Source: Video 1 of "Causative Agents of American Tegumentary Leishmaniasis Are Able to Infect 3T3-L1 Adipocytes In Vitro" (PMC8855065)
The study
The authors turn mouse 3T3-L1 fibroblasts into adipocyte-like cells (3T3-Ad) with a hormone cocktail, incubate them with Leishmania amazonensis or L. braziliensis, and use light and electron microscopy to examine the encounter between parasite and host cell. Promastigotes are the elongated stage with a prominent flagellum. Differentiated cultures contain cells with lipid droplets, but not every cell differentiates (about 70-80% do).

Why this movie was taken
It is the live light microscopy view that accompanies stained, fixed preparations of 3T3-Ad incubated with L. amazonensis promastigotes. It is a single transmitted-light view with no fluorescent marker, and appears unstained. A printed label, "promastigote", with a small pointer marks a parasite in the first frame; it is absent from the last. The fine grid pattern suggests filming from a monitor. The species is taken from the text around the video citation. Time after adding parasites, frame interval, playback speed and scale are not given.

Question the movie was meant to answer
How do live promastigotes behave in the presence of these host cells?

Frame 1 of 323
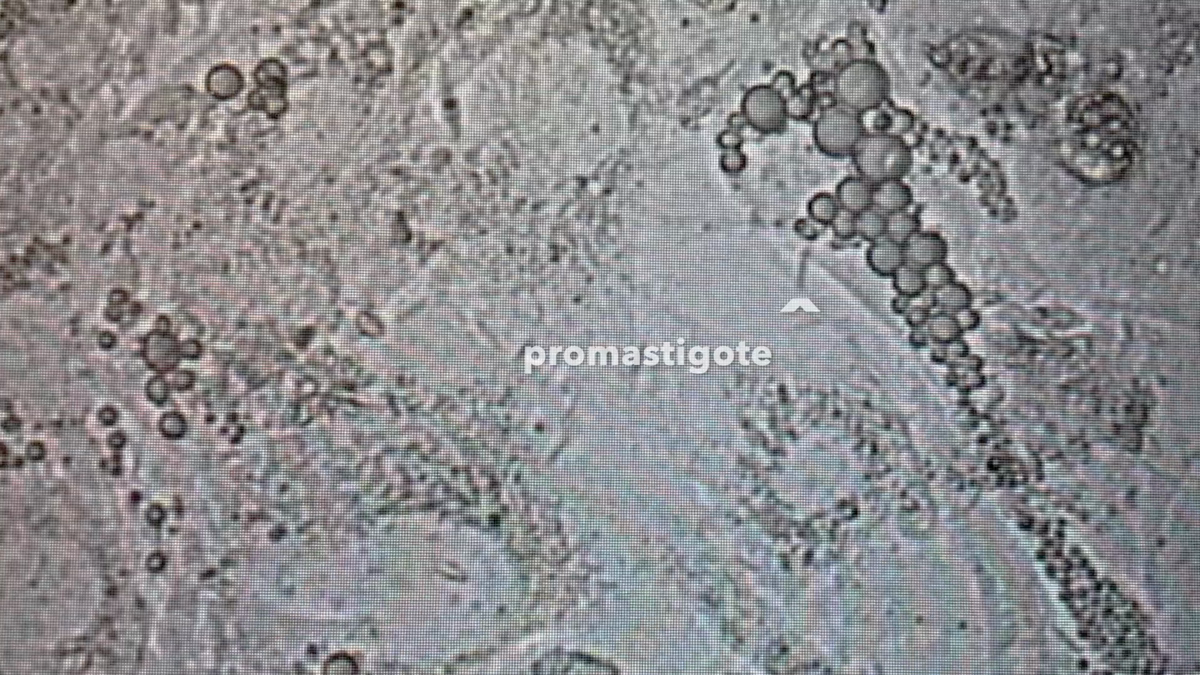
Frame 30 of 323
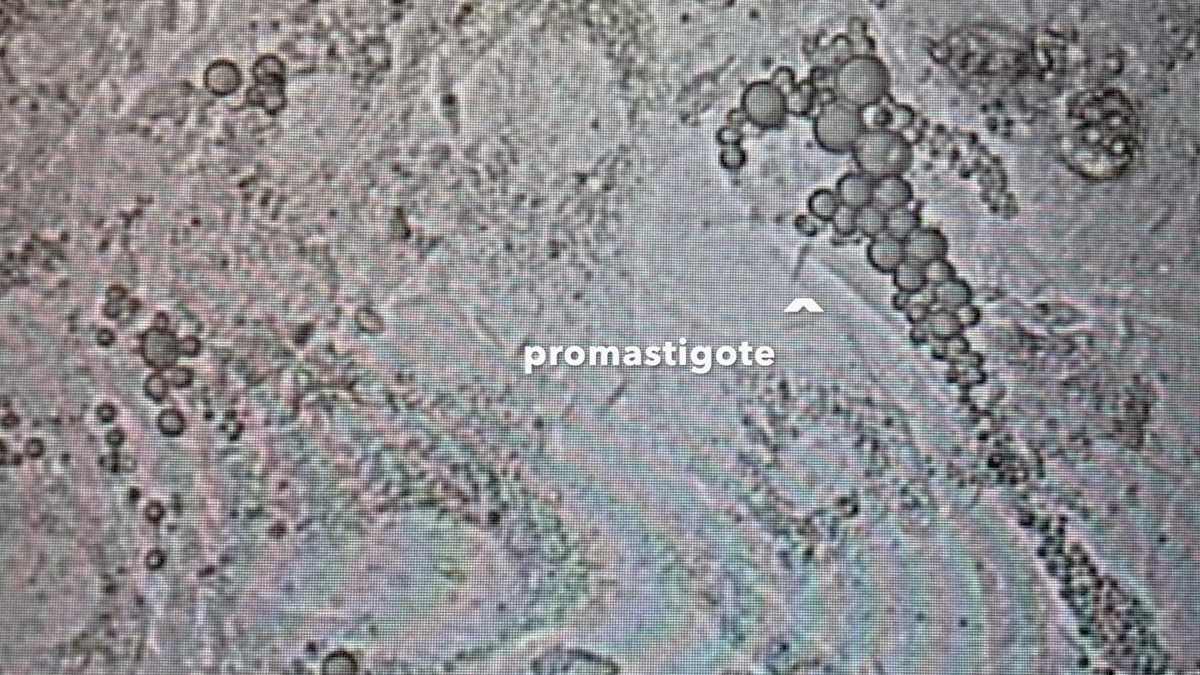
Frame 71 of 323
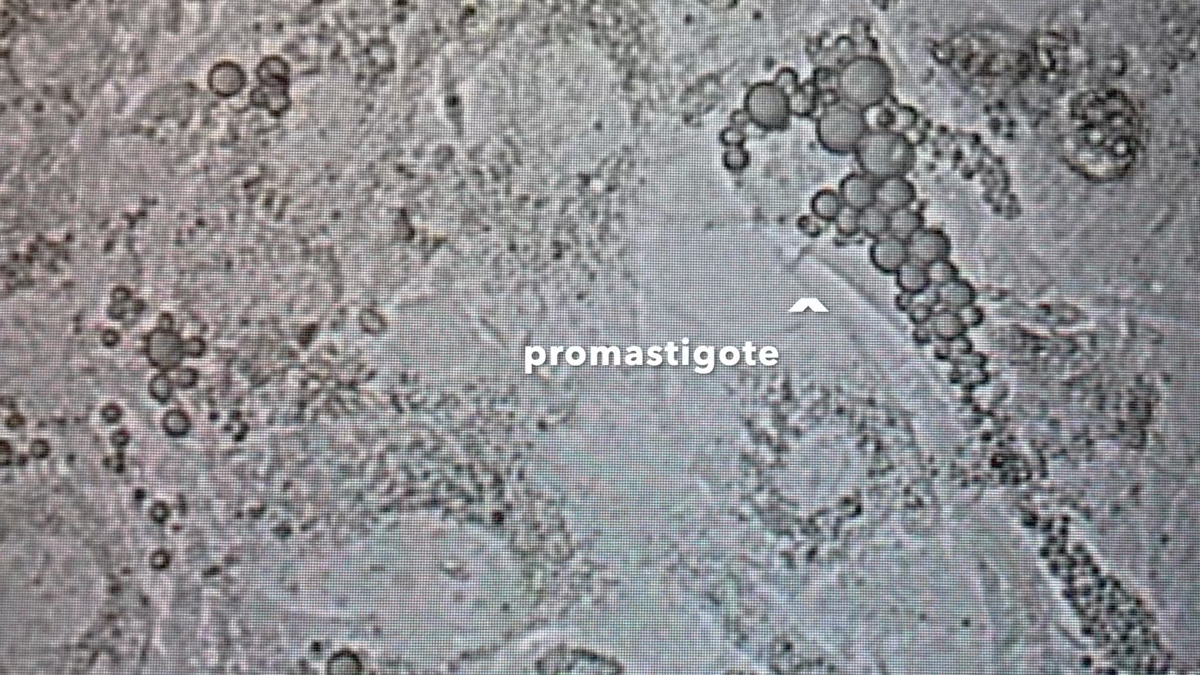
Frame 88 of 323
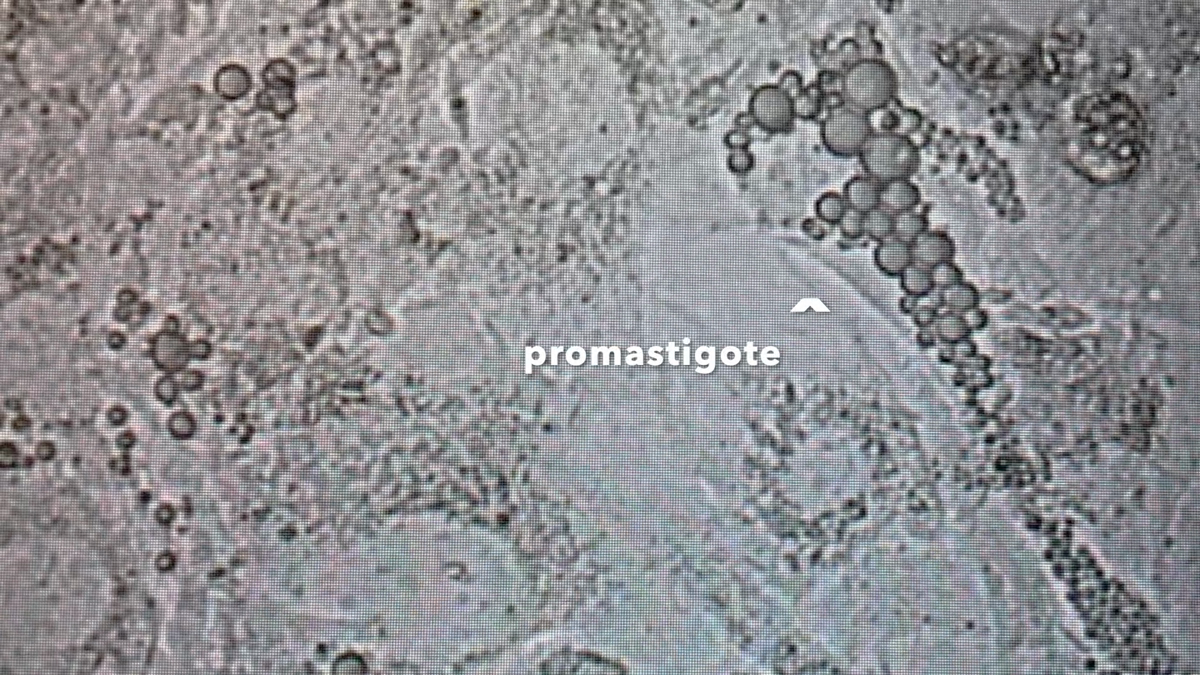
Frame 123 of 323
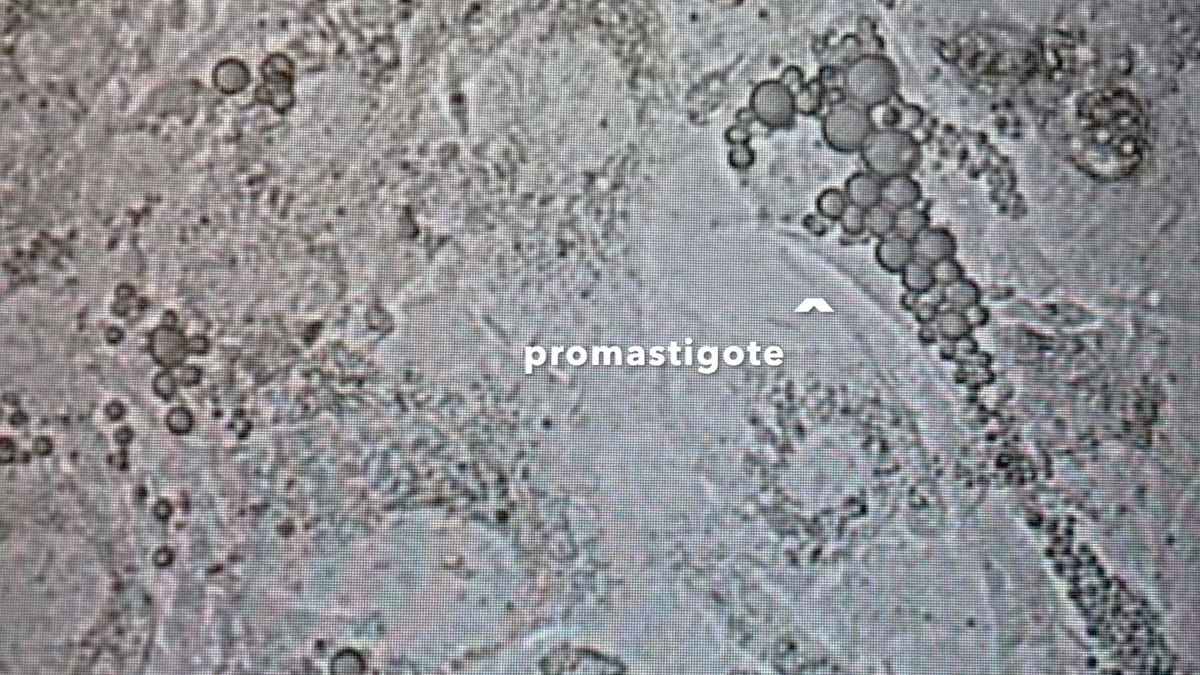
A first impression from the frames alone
A rosette-like group keeps its centre while its spokes rearrange. Seen: slender spokes change from fan to star layouts about a fixed centre while adjacent droplets keep their shapes, and no spoke is seen leaving. Established: promastigotes can form rosettes in culture, joined at one end. Inference: this could be a live rosette anchored on or beside a lipid-bearing cell, which would deliver several parasites to one host site. Filamentous host mitochondria or a host process are alternatives. The notes leave this object unidentified, and it may hold more parasites than the rest of the field.

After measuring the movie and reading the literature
Writhing parasite-like cluster overlooked on fat-cell layer
In a film made to show one Leishmania parasite touching a fat-like cell, one unlabelled spot holds a clump of slender moving bodies that stays in one place while its members change position, most simply a small clump of live parasites, although a true rosette fixed to the cell was not demonstrated.

What speaks against the full claim comes first. There is one tuft in one movie, no parasite-free control, no parasite or mitochondrial marker and no known frame interval. The test for spokes turning about a fixed hub did not support it: motion is as strong in the middle as further out, the fitted centre follows the measuring window, and the radial score only reaches the 95th percentile of 250 ordinary textured sites. Part of the tuft's pattern is static, and some other spots, including a droplet highlight, also change.

What is seen is still real. The film is a hand-held view of a screen, so the image drifts and warps. After correction to about 0.3 px, change over time is 36% of the tuft's variance, 1-3% in nearby cytoplasm and droplets, 7% in a perinuclear ring, and 19% at the labelled live promastigote, the positive control. After 12 frames the tuft keeps a correlation of 0.78, the labelled region 0.89 and granular cytoplasm 0.98. These rank regions but do not compare speeds, because the labelled parasite fills less of its box. The activity stays at one site in six of six time windows. The measured spokes, 21-39 px by 6-9.5 px, resemble the labelled body at 32-38 by 8.5 px.

I infer a cluster of several live promastigotes (0.8). Host mitochondria or a cell process are less likely because similar host regions in the same frames change little, but without a dye they are not excluded. A rosette joined at one end is less certain (0.45). Promastigotes attached separately to one patch would look much the same, and Figure 1B shows that single attachment by the flagellum occurs. Anchoring to the host cell is untested (0.4), as is delivery of several parasites to one cell. A spoke that becomes visible at the upper right late on may be an arrival or a focus change.

In the text passages read and in Figures 1-3 the authors show no promastigote cluster; Figure 4, growth kinetics by its caption, was not opened. The nearest paper opened reports rosettes in L. mexicana culture, 0.7% of parental and 7% of FAZ2 null cells, without host cells. What is left as new is the setting, one case. Parasites came from stationary culture at 20 per cell, so a rosette carried over from culture is an ordinary explanation (inference). GFP parasites with a mitochondrial dye, and a parasite-free control, would decide it.

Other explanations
1) Unjoined promastigotes, separately attached or trapped at one patch (about 0.35; a version of the leading cluster). For: no quiet hub and borderline radial score; the paper shows a single promastigote attached by its flagellum. Against: star-like layouts recur by eye. 
2) Filamentous host mitochondria or other organelles (about 0.06). For: lies in granular cytoplasm; part of the pattern is static; a few host-associated spots also change. Against: two granular regions and a perinuclear ring show 3-7% change against 36%; spokes are as wide as a promastigote. No mitochondrial dye. 
3) Ruffling or retracting host process (about 0.05). For: close to a cell margin; frame interval unknown. Against: slender bodies swing back and forth over 10-20 frames while the nearby margin holds still by eye. 
4) One or two parasites over static host filaments (about 0.07). For: static share of the pattern; sector counts may include host texture. Against: activity fills the whole disc to r about 36 px. 
5) Imaging artefact: screen grid, moire, shake or focus (about 0.02). Against: local excess after sub-pixel registration.

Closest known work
Nearest: PMC7608989 (opened). L. mexicana axenic culture, rosettes 0.7% in parental and 7% in FAZ2 null cells. Same: promastigote rosettes, including in the parental line. Differs: no host cells; passages read describe neither motion nor anchoring. Left as new: only the setting, one rosette-like moving cluster over an adipocyte-like culture, L. amazonensis, live. 
PMC8855065, source (opened): single promastigotes touching 3T3-Ad; no group reported in what was read. 
PMC3994643 (opened): L. amazonensis run-and-freeze motility in collagen; no rosette passage returned. 
PMC8553825 (opened): L. infantum inside 3T3-L1 and primary adipocytes; no rosette passage returned. 
PMC12399602 (opened): L. amazonensis with fibroblasts; only a reference-list match. 
PMC9967396, PMC8623338, PMC10195081, PMC9144296, PMC7750183, PMC8794473, PMC9024700: opened by keyword; no passage on rosettes at host cells returned. 
From memory, not opened: a Leishmania rosette paper by Iovannisci and colleagues; not found by searches 18 and 31.

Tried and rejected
Single-region rigid registration left false motion far from the anchor; replaced by the quadratic warp. Fixed hub, sought by radial SD and radial-gradient centre: came out against. The first centre estimate looked stable (SD 1.3 and 2.1 px) but proved biased toward the test window, so it is not used as evidence. Counting individual parasites: not possible; dark-sector counts may include host texture. Other moving patches: slender dark bodies near x 553, y 416 look like further motile parasites by eye; others are a bright particle, a droplet highlight and a spot beside droplets, so motion alone does not identify a parasite. Whether the tuft holds more parasites than the rest of the field was not tested.

